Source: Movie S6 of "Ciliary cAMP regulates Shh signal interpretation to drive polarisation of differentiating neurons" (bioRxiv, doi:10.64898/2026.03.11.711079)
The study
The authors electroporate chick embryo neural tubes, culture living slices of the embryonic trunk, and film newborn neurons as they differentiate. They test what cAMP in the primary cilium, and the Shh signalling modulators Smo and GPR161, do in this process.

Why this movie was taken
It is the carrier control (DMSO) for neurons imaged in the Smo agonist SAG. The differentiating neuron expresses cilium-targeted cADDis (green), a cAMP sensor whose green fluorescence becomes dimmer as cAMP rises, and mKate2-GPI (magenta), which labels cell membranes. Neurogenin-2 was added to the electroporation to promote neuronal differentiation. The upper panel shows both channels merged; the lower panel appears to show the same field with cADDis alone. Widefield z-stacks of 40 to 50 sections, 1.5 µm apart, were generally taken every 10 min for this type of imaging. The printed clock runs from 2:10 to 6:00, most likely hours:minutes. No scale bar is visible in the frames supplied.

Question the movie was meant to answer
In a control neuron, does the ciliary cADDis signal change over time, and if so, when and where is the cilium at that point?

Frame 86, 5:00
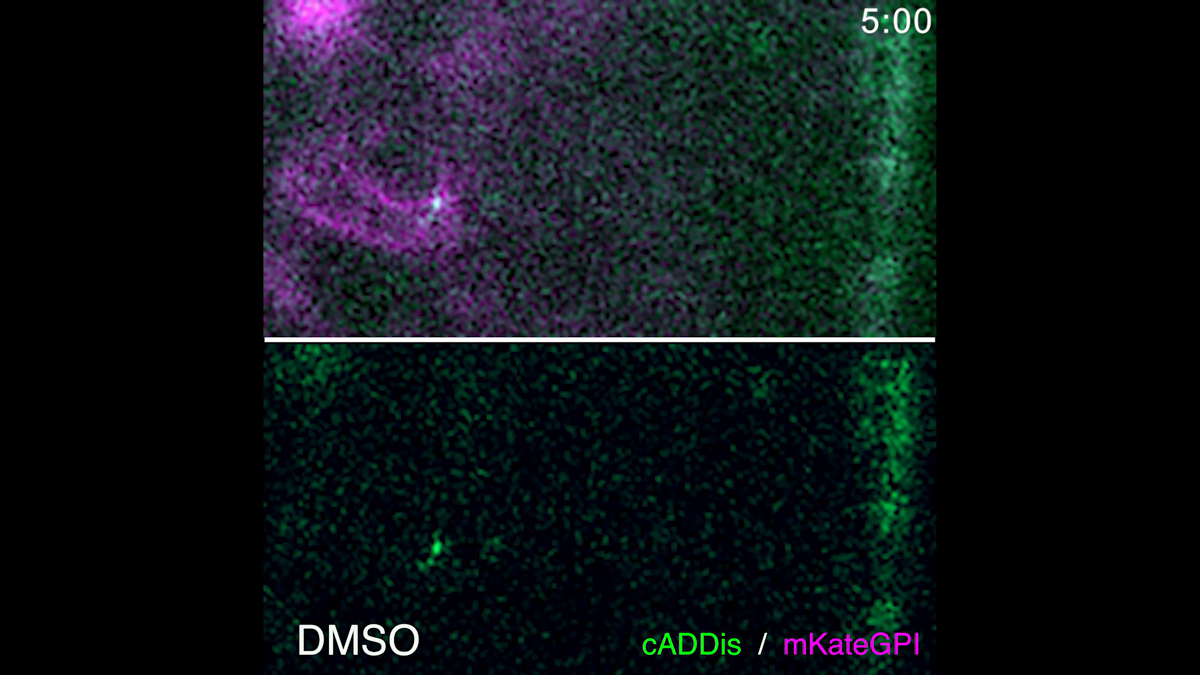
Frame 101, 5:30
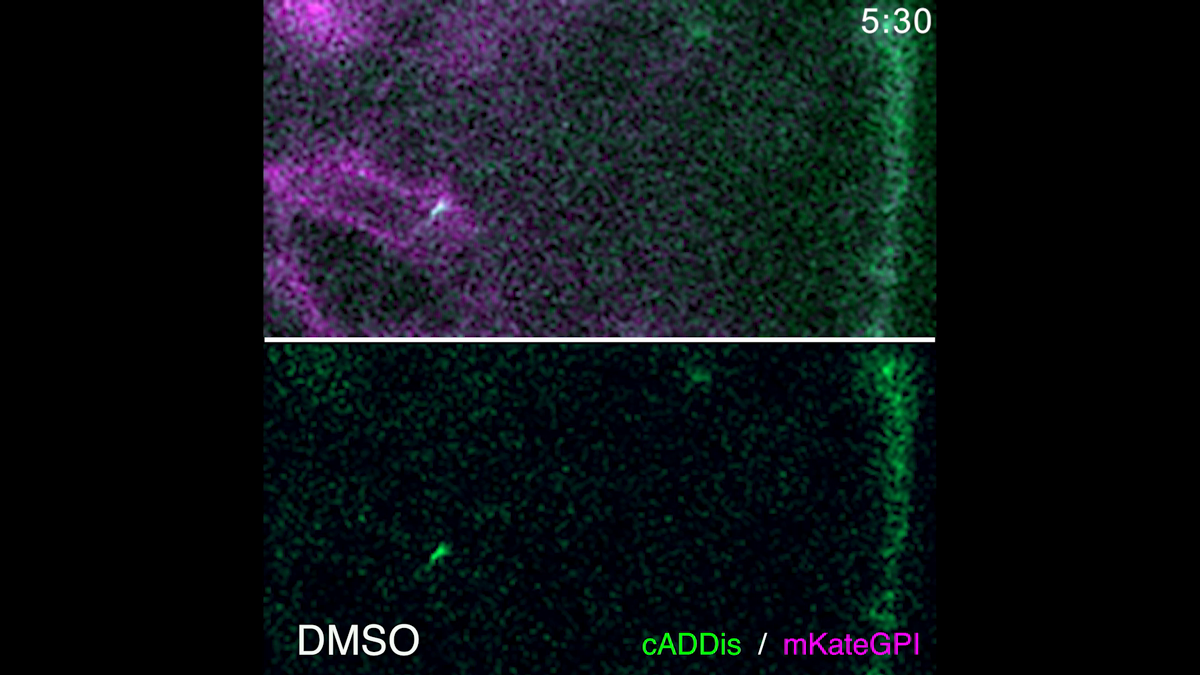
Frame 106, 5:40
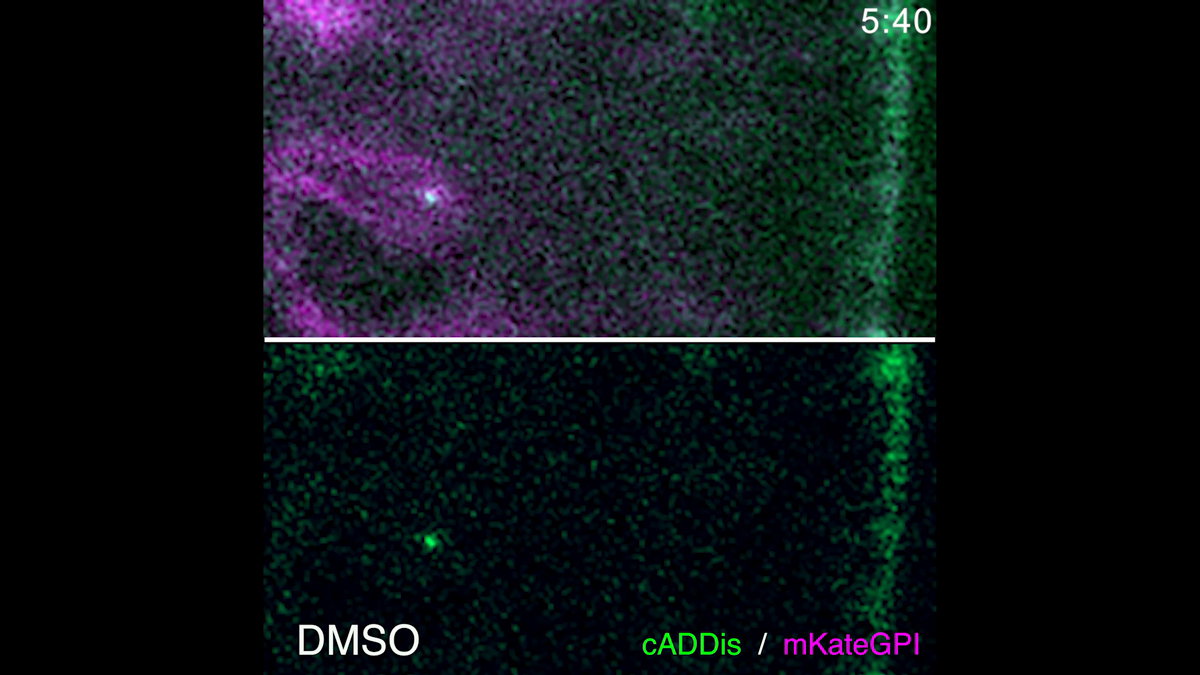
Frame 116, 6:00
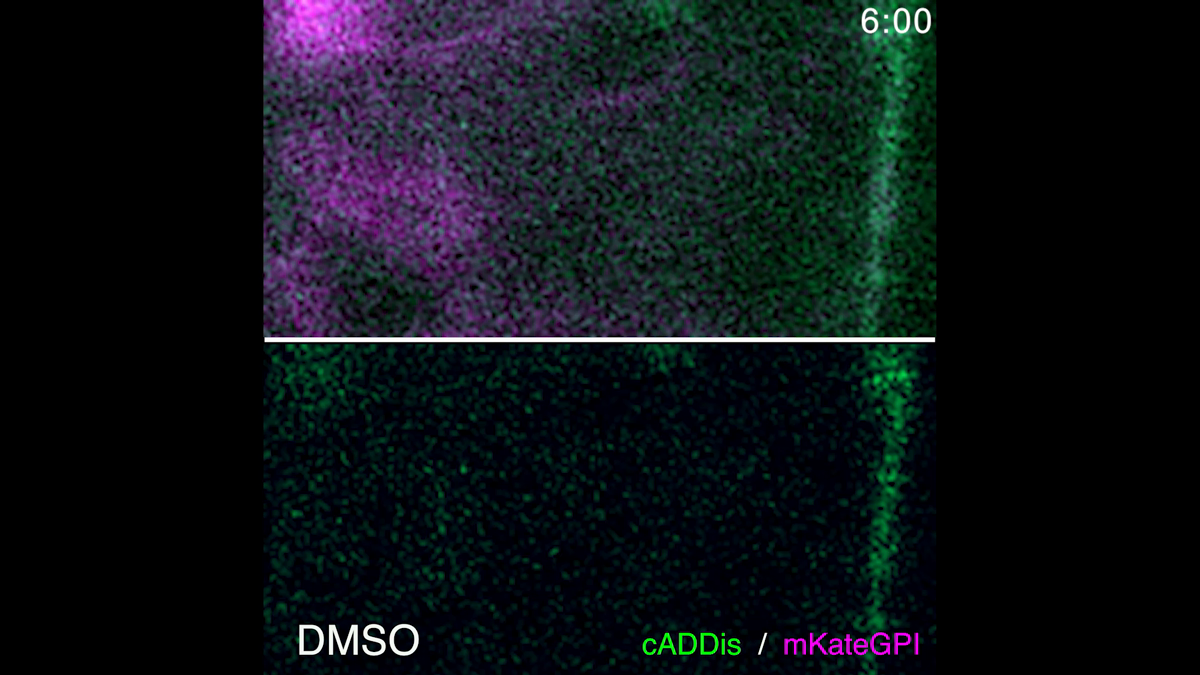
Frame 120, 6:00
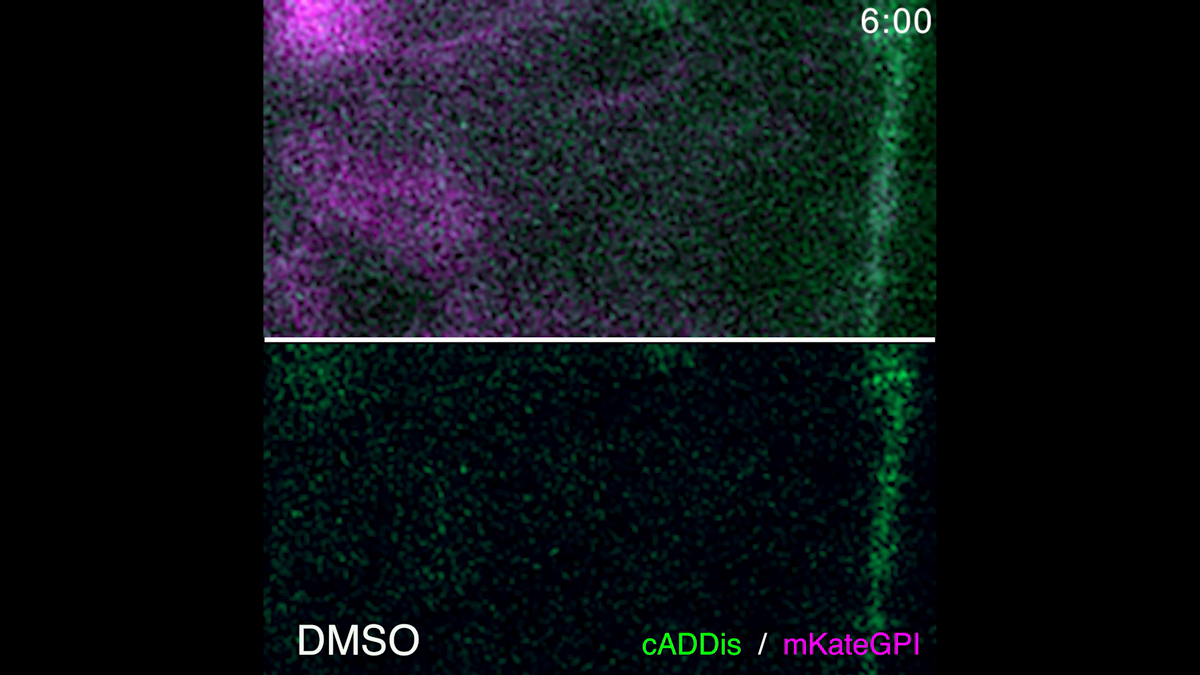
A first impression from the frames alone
Ciliary cADDis is lost abruptly only after the process has withdrawn and the cilium sits beside the soma. Frames: the cilium is a compact bright spot at 5:40, roughly halved at 5:50, and not identifiable at 6:00. Over the same 20 minutes the apical ciliated band loses only a little signal. Before this the cilium stayed detectable for over three hours of withdrawal, recovering from every dip. Established: cADDis dims as cAMP rises, and GPR161, which promotes ciliary cAMP, enters the rebuilt cilium of detached neurons. Inference: a late switch to high ciliary cAMP may be tied to arrival at the soma and not to apical detachment. mKate2-GPI at the cilium falls too and the soma blurs at 6:00, so defocus, tilt or ciliary loss competes with this reading.

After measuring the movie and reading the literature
Cilium's cAMP-sensor signal vanishes late, beside soma
In this one control neuron the green cAMP-sensor signal in the cilium stays bright until 5:40 and is gone by 6:00, as the paper itself reports for such cells, but red light at the cilium falls too, so this movie alone cannot tell a rise in cAMP from the cilium tilting out of view or being lost.

A newborn neuron in the chick neural tube draws back its apical process with a rebuilt cilium at the tip. The first reader saw the green cAMP sensor in that cilium stay bright through withdrawal and vanish in the last 20 minutes. In this one cell that is correct. Ciliary green is 101-125 display units from 5:00 to 5:40, 48 at 5:50, and no spot is found at 6:00. The apical band falls only about 11%. The event rests on three images, each repeated for about five frames. The cilium had been at the soma edge for about 2 h, so loss does not coincide with arrival.

It is not new. The preprint reports a sharp fall in ciliary green as the cilium enters the cell body, in 10/10 cells and in 27 DMSO cells citing this movie, and shows this cell at 5:50. Of the movies opened, 2 of 2 controls lose the signal (S1 clearly, with a sharp soma; S4 weakly), and 2 of 2 perturbed cells keep a detectable cilium (S5, S7), although the SAG cell also dips to about half.

The cause is untested here. The deciding test is a z-summed green/red ratio with an independent cilium marker, and it cannot be run on rendered movies. The sensor carries mCherry, and red at the cilium falls from 40±8 to 19±7 as green falls, leaving R/G at 0.33±0.06 and then 0.39±0.14. A cAMP rise alone should spare the red. But red also contains mKate2-GPI and perhaps bleed-through, green is clipped, and R/G was raised in four earlier dips.

A focus check was mixed. A fixed soma box lost texture (10.3 to 7.1), but membrane around the cilium did not (5.7, 7.3, 6.2), and texture does not track ciliary green (Spearman 0.08, n=19). Flux within 25 px fell 39% at 5:50 against 60% in the spot, then 82% at 6:00. I first favoured defocus; these numbers reduce that. I now put a cause that lowers both colours at about 55% (out of plane or tilt 35%, loss of cilium or sensor 20%) and a cAMP rise as main cause at about 35%. This concerns one cell, not the paper's population claim.

Side point: three of the four panels of Figure 2D are low points of the trace, and the recoveries between them are not shown.

Next step: reanalyse the existing z-stacks as a green/red ratio summed over z and aligned to the loss, in DMSO, SAG and knockdown cells. A rising red/green ratio supports cAMP; a flat one supports tilt or ciliary loss.

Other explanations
1. Rise in ciliary cAMP as the main cause (authors, first reader), about 35%. For: S1 loses signal with a sharp soma (1 cell); signal persists in S5 and S7 (1 cell each); paper 10/10 and 27 cells; no local blur at 5:50; raised R/G at 3:10, 3:40, 4:40, 4:50. Against: R/G at 5:50 not measurably raised (0.39±0.14 against 0.33±0.06); loss larger than with forskolin; neuron traces are green only; S7 also dips to about half and recovers.
2. Tilt or defocus alone, about 35%. For: fixed-box texture falls, spot flux falls more than wide flux at 5:50, three earlier sets of dips recovered. Against: local texture steady, no texture-green correlation, wide flux also lost at 6:00.
3. Loss, shortening or shedding of the cilium or loss of sensor, about 20%. For: both colours fall; would fit S1 too. Against: Arl13b-positive cilia are present at the cell body during axonogenesis.
4. Bleaching or display scaling, under 3%: apical band falls only about 11%, cilium steady for the previous 40 min. Remainder: mixtures.

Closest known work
Nearest: the source preprint (opened): same cell, event and interpretation; left over are only the unplotted recoveries and the red/green comparison, which qualify its example and are not a new finding. PMC7252506 (passages opened): same lab and tissue; rebuilt Arl13b cilium reaches the soma and GPR161 enters it in distal cells (19 of 28); no cAMP imaging in passages read. PMC13281347 (passages opened): names 5HT6-mCherry-cADDis as a reported tool; ciliary PKA in Hedgehog signalling. PMC11914567 (passages opened): ciliary cAMP sensors in beta cells. PMC13289941 (not opened, abstract opening only): SAG lowers ciliary PKA activity.

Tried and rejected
My first reading, mainly defocus at 55%, was lowered to 35% after a check. Automatic tracking jumped to the apical band (discarded). Disk sums in a check were not centred on the spot and are replaced by a check. Unfiltered red was noisy (SD about 20), so high-passed values are used except at 6:00. S1 merged red after loss is unusable because the panel registration fails. S4 was not traced. Bleaching and duplicated frames do not explain the drop. Bleed-through could not be tested.

